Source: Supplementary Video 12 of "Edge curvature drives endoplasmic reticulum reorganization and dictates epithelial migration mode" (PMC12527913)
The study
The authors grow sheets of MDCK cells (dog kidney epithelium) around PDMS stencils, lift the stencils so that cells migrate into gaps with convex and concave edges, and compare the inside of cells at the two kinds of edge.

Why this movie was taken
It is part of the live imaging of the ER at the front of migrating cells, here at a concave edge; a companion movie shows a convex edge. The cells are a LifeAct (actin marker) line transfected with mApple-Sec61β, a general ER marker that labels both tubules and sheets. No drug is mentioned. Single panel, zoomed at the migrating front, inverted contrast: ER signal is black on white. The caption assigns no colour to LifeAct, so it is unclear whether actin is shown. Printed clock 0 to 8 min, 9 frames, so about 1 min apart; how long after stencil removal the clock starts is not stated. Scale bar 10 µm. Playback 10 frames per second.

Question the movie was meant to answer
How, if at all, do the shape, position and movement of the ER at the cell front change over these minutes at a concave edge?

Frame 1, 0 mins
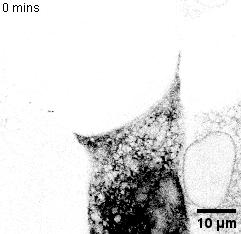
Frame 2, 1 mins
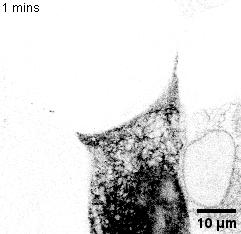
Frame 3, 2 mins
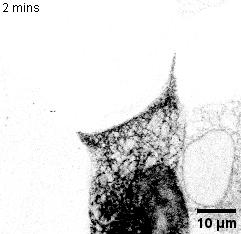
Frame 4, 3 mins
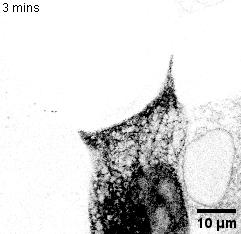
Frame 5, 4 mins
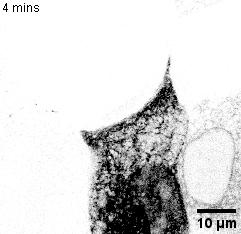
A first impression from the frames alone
ER rapidly invades the process base in a decelerating burst, well ahead of the local edge advance. Seen in frames: at 0-1 min the process base holds only pale, even Sec61β signal. By 2 min the dense ER front has moved about 3 µm into it, then about 2 and 1 µm in the next two minutes, while the middle of the margin advances by only tenths of a µm per minute. The notes estimate that total signal in the base roughly triples while its area less than doubles, so the base widens as it gains ER and passive crowding into a shrinking space is a poor explanation. The burst is mostly over by 4-5 min, yet corner convergence continues until about 7 min, so the two processes are at least partly uncoupled. Inference: a transient delivery event, such as a microtubule bundle reaching the corner, cytoplasmic flow, or release of a barrier. A focus or thickness change may exaggerate the gain.

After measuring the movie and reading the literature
ER fills one cell's corner within four minutes
In one cell at a concave gap edge, dense endoplasmic reticulum moves about 7 µm into a pale corner within four minutes and then slows, faster than the nearby cell edge moves; the cause is unknown and the event did not recur as such in three other concave-edge movies.

The tests that would settle this finding, ER per cytoplasmic volume, a z-stack, and actin or microtubule markers, do not exist for this cell. What follows is one event in one cell, and it did not recur as such in three other concave movies.

At time zero the concave rim holds a pale, ER-poor band along its right two-thirds and into the base of the long process. Within four minutes dense ER occupies it. The front climbs at about 1.8, 2.6, 1.5 and 1.0 µm/min and then 0.5 or less, while the nearby margin advances at 0.2-0.8 µm/min. The peak step is robust to threshold; the first and fourth are not. Corner signal rises 2.95-fold as corner area rises 1.44-fold. Pixels that stay inside the cell throughout still rise 2.4-fold, and matched cell widths show the same, so crowding into a shrinking space is a poor explanation. The neighbour's ER and nuclear envelope stay nearly flat and the stage does not drift, so a whole-field artefact is unlikely.

The reader's picture needs narrowing. Filling is not special to the process base: the middle of the rim fills first, at 0-2 min, though not in strict order. A dense patch can be followed upward 4.6 µm, which suggests displacement of ER already near the front. Against that, this cell's visible front gains 61% signal by 4 min and the middle network is not depleted. Thickening or settling of the cell into focus therefore remains a serious rival. Video 7 strengthens it: two margin tiles there jump 1.5- and 2.1-fold, mostly between its first two frames.

Video 7 corner tiles otherwise gain at most 1.29-fold per 3 min, where the same measurement gives 2.52-fold in this corner. Videos 8 and 10 show dense ER moving into a corner over tens of minutes, and in Video 10 the front mostly keeps pace with the tip. Convex Video 11 was not a clean negative.

Microtubule delivery, flow and barrier release are all untested. The paper reports microtubule sliding and tip attachment to be dispensable for sheet accumulation at concave edges.

The paper shows this cell in Fig. 2i with an arrowhead on ER moving forward near this corner and states that ER at concave edges moves forward and accumulates. A reviewer objected that the 8-min videos are too short. What remains is minute-scale kinetics from a single cell.

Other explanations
1. Local thickening or settling of this cell into the focal plane, possibly soon after imaging starts (about 30% as main cause, likely contributor). For: front signal up 61%, perinuclear signal up, middle network not depleted, fixed boxes in corner, middle and left corner all rise from frame 1, and a jump between the first two frames of Video 7. Against: sharp travelling front, patch tracking, stable neighbour.
2. Passive crowding into shrinking space (under 5%): corner area grows.
3. Whole-field focus, gain or drift artefact (under 5%): neighbour flat, drift at most 0.2 px.
Drivers, all untested and compatible with the main explanation: microtubule or motor delivery (about 10%; the paper says microtubule sliding and tip attachment are dispensable for sheet accumulation at concave edges); replacement of an ER-poor lamellipodial rim by an actin bundle (about 25%; only the pale rim at 0-1 min fits, actin not shown); cytoplasmic flow or contraction (open).

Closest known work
PMC12527913 (source; passages and figures opened): same cell, same forward ER movement and accumulation. Left as new: only minute-scale speed, slowing, and the rim-and-corner description, from one cell.
PMC11236710 (opened at passages): polarised ER and ER-plasma membrane contacts in migrating cells, more RTN4-rich curved ER at the front and CLIMP63-rich flat ER at the back, retrograde contact flow; no concave corner filling.
PMC9120458 (abstract only): Climp-63 dependent perinuclear ER accumulation in a wound assay; nuclear positioning, not front invasion.
Seven searches found no other report of ER filling a concave-edge corner; papers outside the open collection could not be checked.

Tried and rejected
Rejected as full explanations: stage drift, whole-field focus or gain, saturation (cap-200 gives the same trend), area growth and local width. Redistribution out of the middle network: not seen, that region rises. Abandoned tests: block fold-gain fires on convex tubule growth and Video 8 texture; Video 8 threshold front is noisy and has no scale bar. My first Video 7 statement (at most 1.14-fold) held only for two boxes; finer tiles give up to 1.29-fold in corners and 2.1-fold elsewhere on the margin. Not possible here: volume normalisation, microtubule or actin test, drug test.

